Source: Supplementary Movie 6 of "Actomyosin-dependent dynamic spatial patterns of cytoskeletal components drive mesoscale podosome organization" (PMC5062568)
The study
The authors film fluorescent cytoskeletal proteins in dendritic cells grown from human blood monocytes. They use an image correlation method (time-window STICS) to map local movement of the signal in podosomes, small adhesive structures with a dense F-actin core that are grouped in clusters.

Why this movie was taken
It applies the method to F-actin in an untreated cell on a glass-bottom dish at 37°C. The cell expresses LifeAct-RFP, which labels F-actin (Fig. 3 legend says LifeAct-GFP). Right: confocal movie in grey, a moving average of 10 frames. Left: vector map over the same series after filtering out static signal. Arrows give direction of movement of fluorescent features; size and colour give speed (blue 0 to dark red 0.50 µm/min). White arrows are not explained. Each map is calculated over 10 frames (2.5 min), in overlapping windows. Frames 15 s apart; printed clock 0 to 21 min. Scale bar 10 µm.

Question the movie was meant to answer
Is there directed movement of F-actin signal in the cell, and if so where, in what direction and how fast, and does it change over time?

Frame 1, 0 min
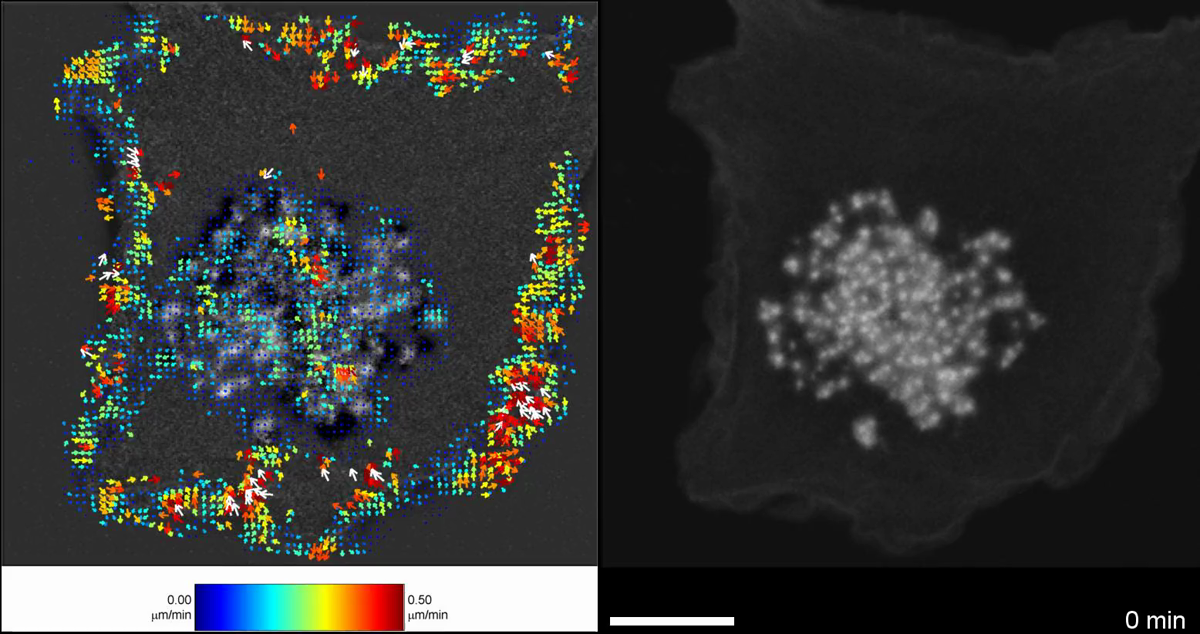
This human dendritic cell has gathered its podosomes into one large cluster, roughly 20 µm across, within a thin, spread cell body. LifeAct shows each podosome as a bright dot, its dense F-actin core. From other work, Arp2/3-driven polymerization builds these cores, a ring of integrins and adaptor proteins such as vinculin and talin surrounds each one, and actomyosin filaments link neighbours. Cores constantly gain and lose actin, so the cluster can probe the substrate and be remodelled. The experiment asks whether F-actin also moves directionally within this network, and whether that movement changes with time.

At the start the cell is well spread, with faint ruffle-like actin along its margin, and the cluster is densely populated inside but looser at its border, where one small group lies apart. Most of the cluster moves slowly, yet local patches share a direction at intermediate speed and a few approach 0.5 µm/min, so motion is regional rather than one collective drift. The margin is faster: along the lower and right edges many vectors point inward, consistent with retrograde flow or edge retraction, while other edges are mixed. The nearly vector-free zone between cluster and margin probably lacks trackable actin structure, so it need not be motionless. Each map integrates 2.5 min, so briefer fluctuations are blurred.

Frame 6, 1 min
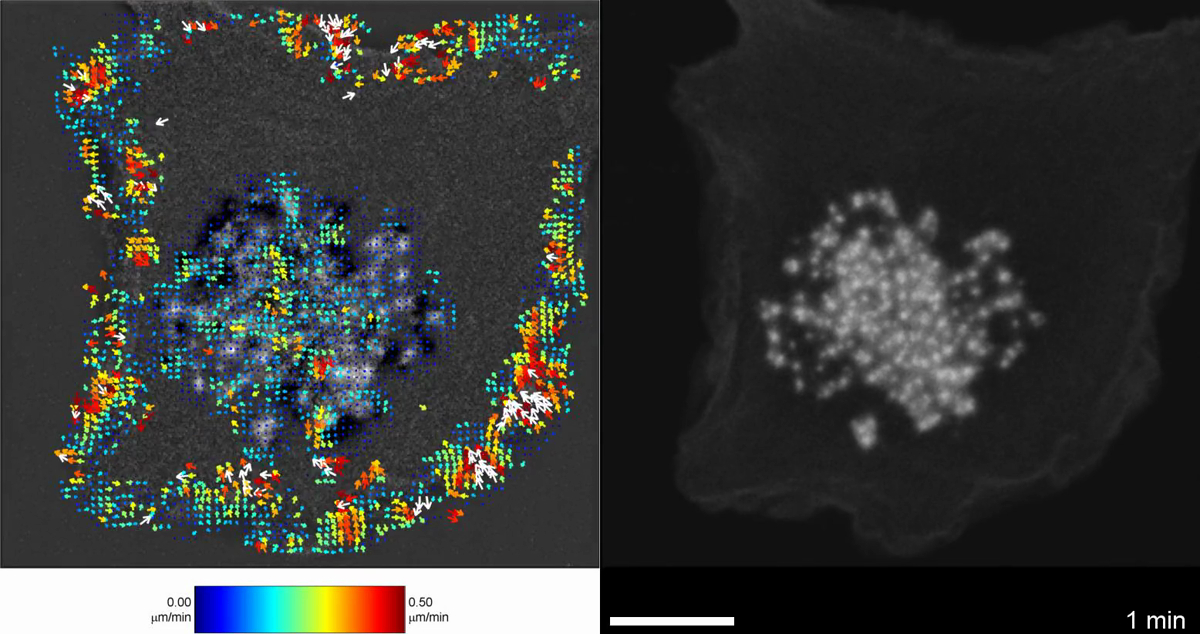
The podosome cluster keeps its overall outline but already loses F-actin at some places and gains it at others. Most cores move by less than about 0.1 µm/min, yet they dim in a pocket on the right flank, by roughly a fifth, and along the upper border, where a notch opens beneath an arc of podosomes; several cores nearer the centre brighten. Some of the shifting vectors probably report this uneven gain and loss rather than cores being carried. One fast patch in the upper interior fades, the lower one shifts slightly, and a short streak of faster movement appears below it, so no stable stream forms. Brief pulls between neighbours remain possible.

At the margin, the lower-right edge sustains fast inward motion and the top gains fast inward vectors, whereas the lower-left corner slows and the hotspot along the lower edge weakens. The outline does not withdraw: the left edge advances by about 0.8 µm, with fast outward vectors at its rim and inward ones behind. Protrusion and inward actin movement therefore occur side by side, which favours retrograde flow or travelling ruffles over retraction. Consecutive windows overlap, and these two maps share about half their frames, so some persistence is built in.

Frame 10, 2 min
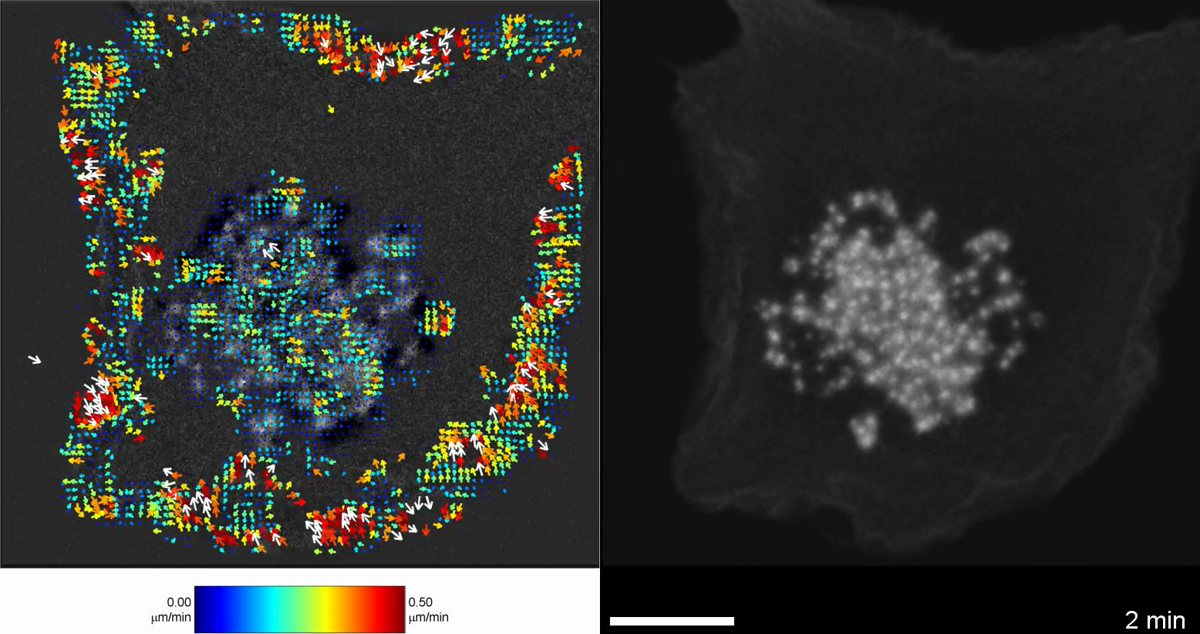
The cell steps up actin movement along its lower margin and pushes its left margin outward. Two patches on the lower edge build steadily, with vectors mostly pointing inward and many at the top of the scale. The outline there does not withdraw, so retrograde flow or inward-travelling ruffles fit better than retraction; polymerization at the membrane, actomyosin pull, or both could drive them. Just beside them, a small group of vectors keeps pointing outward. On the left edge, at about mid-height and above, fast vectors at the rim also point outward, and the edge advances by roughly 0.5 µm, as in a local protrusion. The lower-right edge still flows inward, less intensely. Neighbouring stretches of edge thus behave independently.

Within the cluster, the fast lower patch disappears and the fastest vectors become fewer, while intermediate movement in small, differently directed groups increases slightly. An outlying podosome on the right flank gains faster vectors while its actin core fades by about 40%, so this patch probably reports disassembly rather than transport. Podosomes at the upper and upper-left border dim too, whereas the small group below the cluster brightens. Most cores keep their positions, so F-actin is changing in place.

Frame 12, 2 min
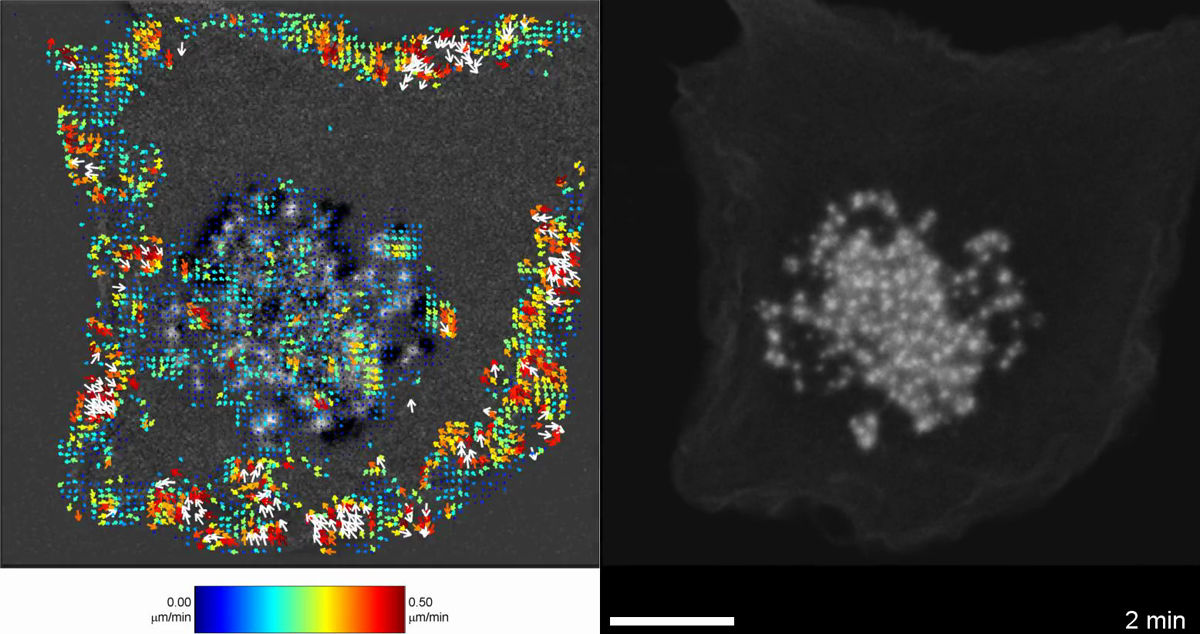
The cell's fast inward actin movement spreads along the right margin while the flow on the lower margin persists. Midway up the right edge, intermediate vectors give way step by step to a dense fast patch, mostly pointing toward the cell interior. The outline there does not withdraw, so retrograde flow or an inward-travelling ruffle is more likely than retraction. At the lower-right corner a few fast vectors point outward where the rim pushes out by up to about 0.5 µm, so local polymerization is probably extending the edge beside a stretch where actin flows inward.

The podosome cluster stays mostly slow and its cores keep their positions. The outlying podosome on the right flank holds its fast patch while its core continues to fade, which again fits disassembly better than transport. Small new patches appear at the left border and in the lower interior, probably from local pulls or core turnover. Only about 30 s have passed, so these maps share roughly eight of ten frames: persistence is expected, and the small new patches need confirmation.

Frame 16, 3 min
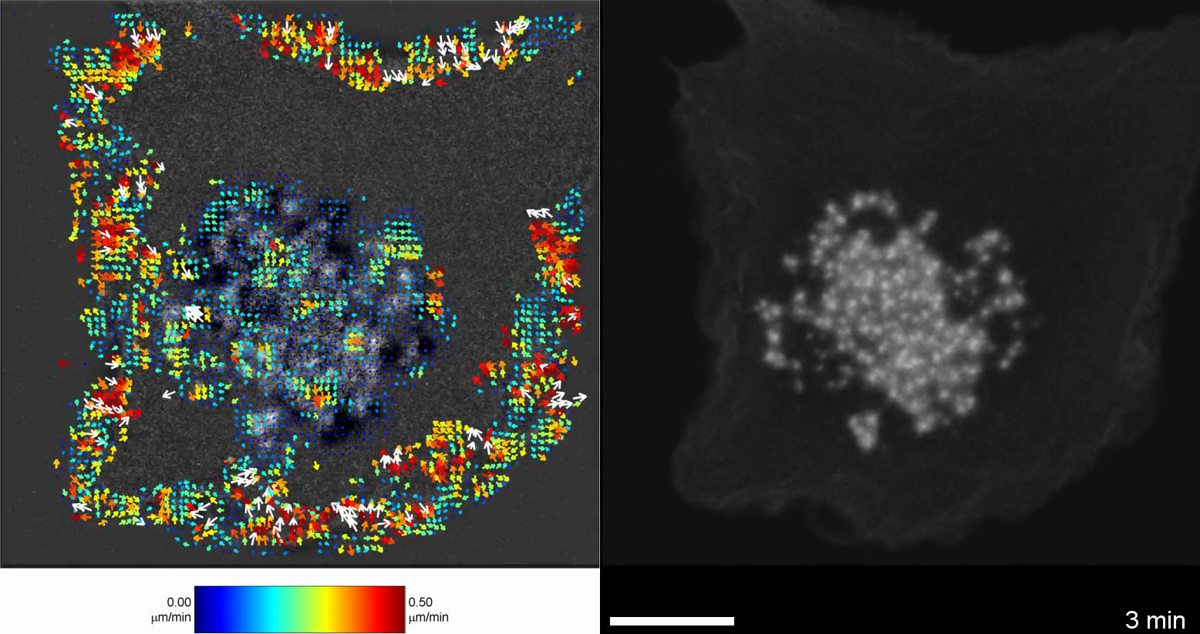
The cell lets its fastest actin flows at parts of the margin ease while it pushes thin lobes outward elsewhere. The left part of the lower edge falls to mostly intermediate speed as a lobe beside it protrudes by up to about 2 µm, and another lobe at the lower-right corner advances by about 1.5 µm, with fast outward vectors at its rim. The mid-right patch stays dense until late, then loses most of its white arrows, which probably mark speeds above the scale. Just inside the lower-right edge, a fast inward-pointing patch grows, and another strengthens partway up the left edge. Protrusion at the rim and inward movement behind it thus coexist, each stretch rising and fading on its own schedule.

Within the podosome cluster, the outlying podosome on the right flank now disappears, so its earlier fast vectors accompanied its loss. The lower-left flank also thins as several of its podosomes dim. The left-border patch lasts throughout and the lower-interior one is still present, so both now look less like noise, although the end maps share about six of ten frames. The loosely packed left fringe becomes livelier. Cores that remain keep their positions, so this is remodelling by loss in place.

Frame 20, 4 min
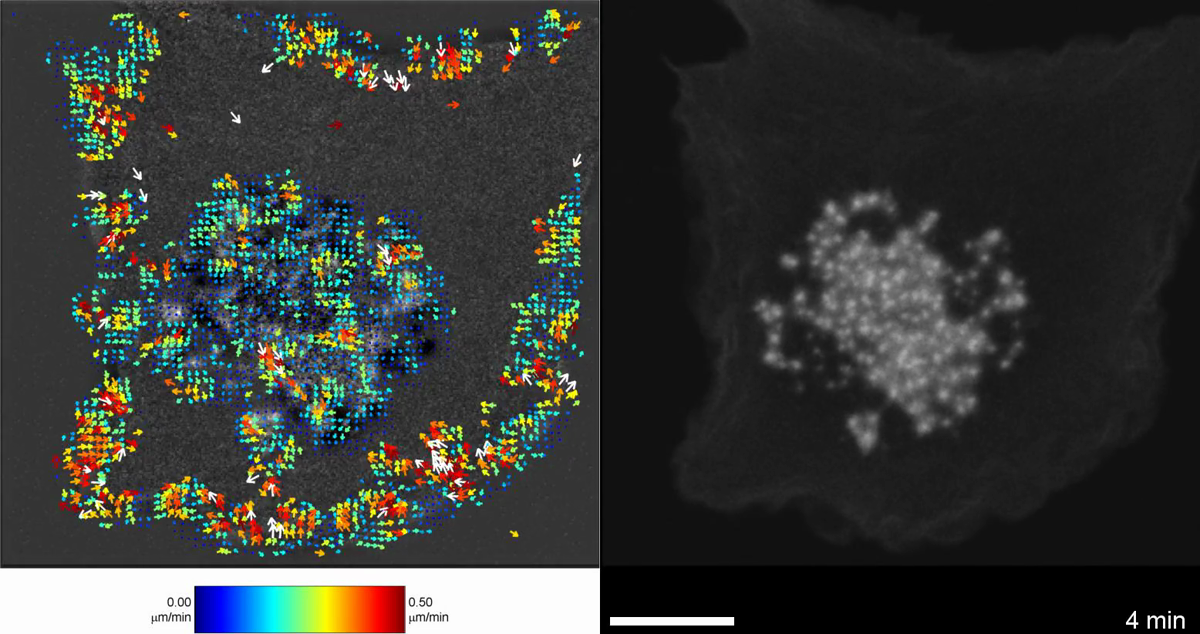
The podosome cluster becomes livelier overall and develops aligned actin vectors along its lower-left flank, while the fastest flow at much of the margin eases. The fast patch in the lower interior extends back into a narrow streak along the edge of the dense core field, with vectors sharing a direction down and to the right over several podosomes. That edge borders a flank that is losing podosomes: its signal has fallen by more than half since the start. The streak therefore probably reports, at least partly, cores losing actin in sequence, because the cores themselves show no clear displacement; a shared actomyosin pull remains possible. Work on image correlation separates such propagation of intensity from real displacement (PMC11987581). The fast patch at the left border dies out, and the new one at the upper-right flank sits on a group of podosomes that is dimming.

At the margin, the mid-right patch drops to intermediate speed and the lower edge and top lose most white arrows, yet inward flow persists just inside the lower-right edge. The lower-left corner, calm earlier, speeds up instead. Activity thus shifts between stretches of edge, favouring local control. The end maps share about six of ten frames, so the decline may be steeper than it appears.

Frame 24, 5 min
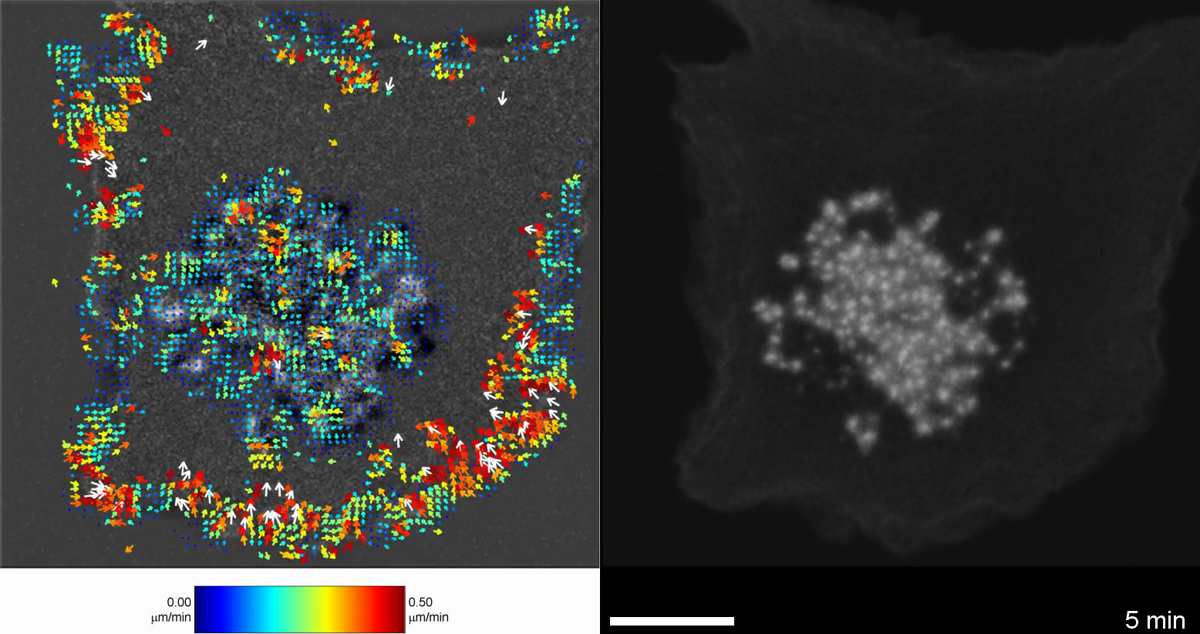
The cell renews fast inward actin flow along its lower and right margins, so the easing I noted at the lower edge was only temporary. Lower-edge vectors increasingly point inward at the top of the scale, while the lower-right patch becomes a longer band extending up the right edge. Vectors at the outermost lower rim remain slower and mixed in direction, and the rim shows almost no net withdrawal, which favours retrograde flow or inward-travelling ruffles behind it over retraction of the whole edge. At the lower left, fast movement narrows to the corner, and the top margin eases, consistent with local control of polymerization and contraction.

In the podosome cluster, the aligned streak quickly shrinks to its upper patch, so whatever coordinated those podosomes was brief, or the streak was a marginal correlation. A new fast patch appears late in the upper interior, while the upper-right one fades. The small group below the cluster, which had been brightening, now loses more than a quarter of its F-actin, and the lower-left flank thins further. Other cores keep their positions, so the change is turnover in place; small pulls are not excluded. The end maps still share about six of ten frames.

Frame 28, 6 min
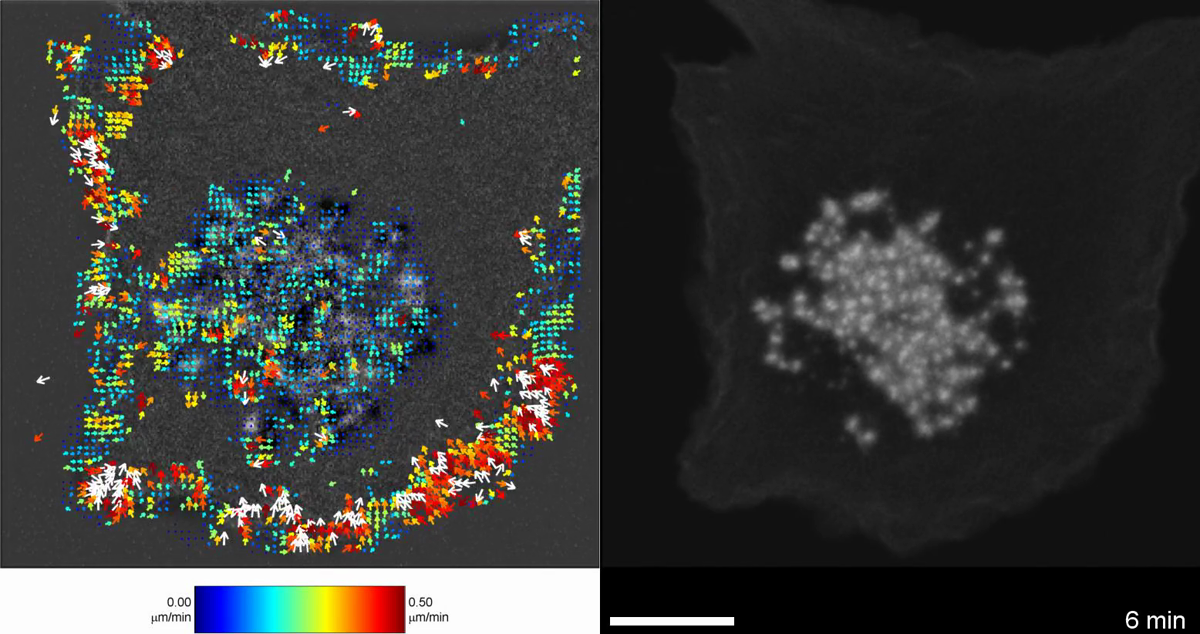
The cell drives inward actin flow harder along its lower margin, now from the lower-left corner to the lower right. Inward-pointing white arrows, probably speeds above the scale, multiply step by step, and the upper-left edge joins in. Stronger edge polymerization or actomyosin pull could explain this. Fast vectors along the lower edge now reach closer to the outer rim, and the lobes at the lower left and lower right draw back by up to about 0.6 µm, so slight retraction accompanies the flow there; the middle of the lower edge does not withdraw. Midway up the right edge, flow instead drops to intermediate speed, so control still looks local.

The podosome cluster becomes quieter: its upper-interior patch disappears, while modest movement builds in the loose left fringe and a small fast patch forms at the lower-left flank, where the last scattered podosomes are fading. Most cores hold their places. The small outlying group below the cluster loses about a third more of its signal and shrinks from three cores to two. Nearby cores at the lower tip stay bright, so this is probably real F-actin loss rather than a focus change.

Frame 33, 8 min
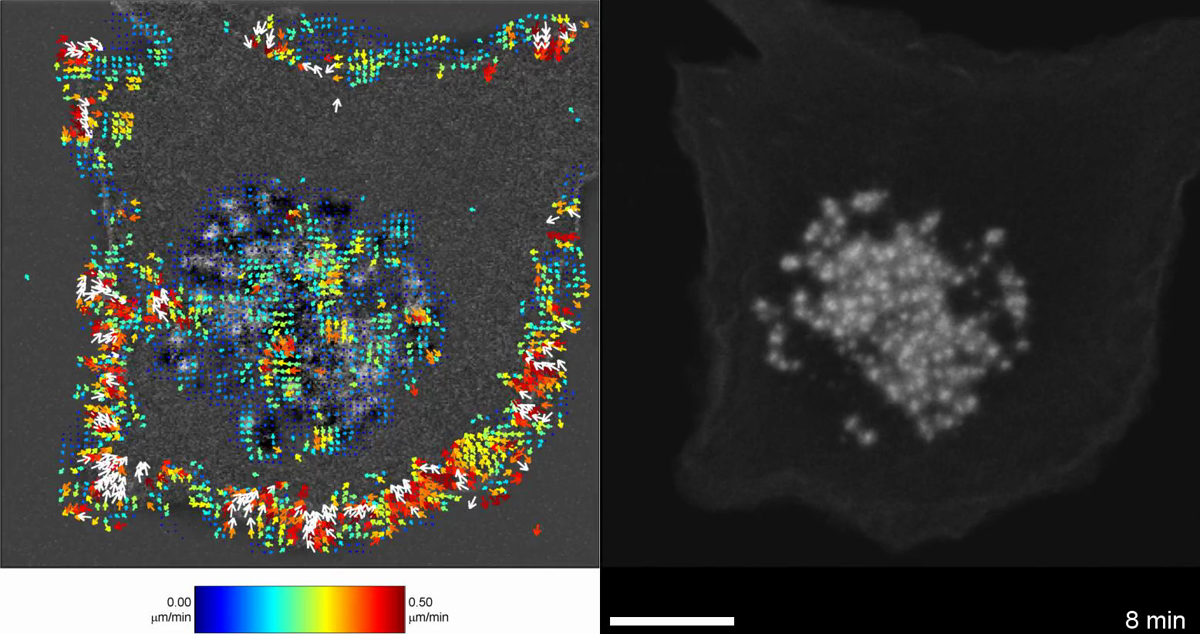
The cell extends fast actin movement up its left margin, from the lower-left corner to about mid-height, while the lower edge keeps its strong inward flow. Intermediate vectors on the left rise stepwise to the top of the scale, but their directions are more mixed than below, so local ruffling or sideways actin flow is as plausible as simple retrograde flow. Along the lower edge, the lobe toward the left draws back by up to about 1 µm, so edge withdrawal now contributes to the inward movement there. Meanwhile, part of the lower-right band slows to intermediate speed, and a small fast patch appears at the upper-right corner, again favouring local control.

In the podosome cluster, a fast patch emerges and persists at the outlying podosome nearest the left margin, just as that podosome loses about a third of its signal, so the vectors probably report disassembly. A lower-interior band likewise develops where the lower-left edge of the core field dims and begins to form a notch. An upper-right interior patch gains aligned vectors, from a local pull or uneven turnover. Surviving cores barely move. The small group below loses only a little more and keeps two cores.

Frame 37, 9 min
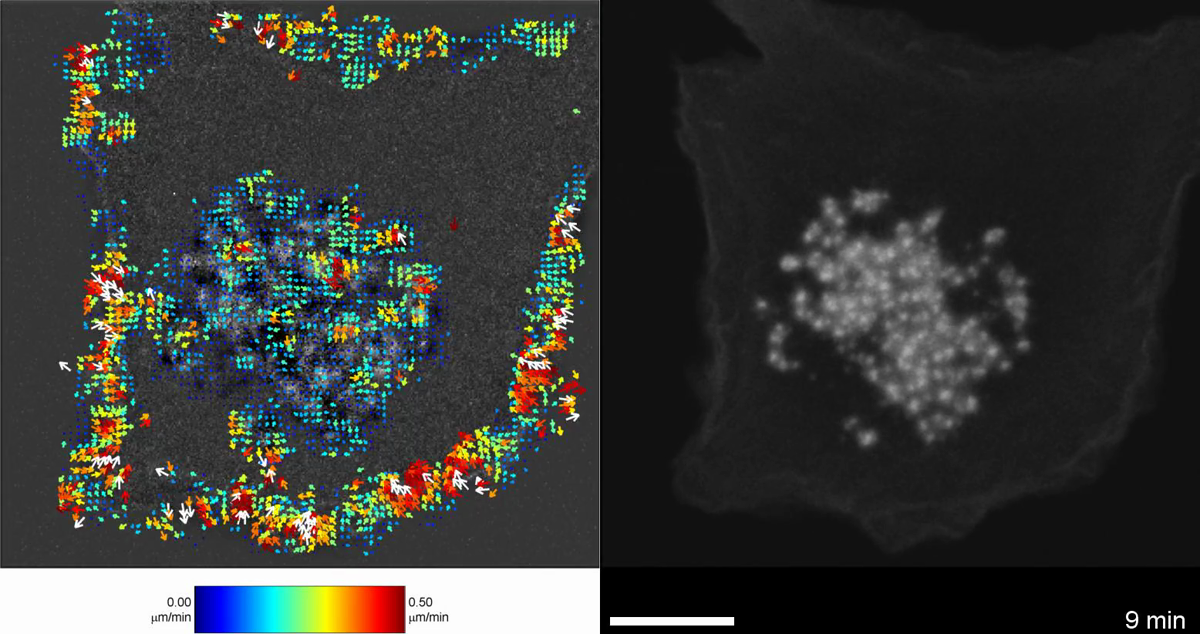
The cell relaxes its fast actin flow along the left and lower margins, so the surge up the left side was temporary. Vectors at the lower-left corner lose much of their top speed step by step, the upper-right corner patch fades, and the lower edge breaks into shorter inward-moving patches. Between the corner and lower middle, a few fast vectors now point outward in successive maps, and the rim there pushes out by up to about 1 µm, so a small lobe is protruding where another had just withdrawn. The lower-right edge stays fast and inward, again fitting local control of polymerization and contraction.

Within the podosome cluster, the lower-interior band and the outlying left patch dissolve. The outlying left podosome itself continues to fade, and the notch in the lower-left edge of the core field deepens, so these vectors accompanied core loss. Fast movement instead appears late in the upper-right interior and at an outlying upper-right group that is slowly dimming. Of the two cores in the small group below, the upper one dims; fast, mixed vectors on its margin side are uncertain because the signal is weak. Most other cores stay in place. The end maps share about six of ten frames.

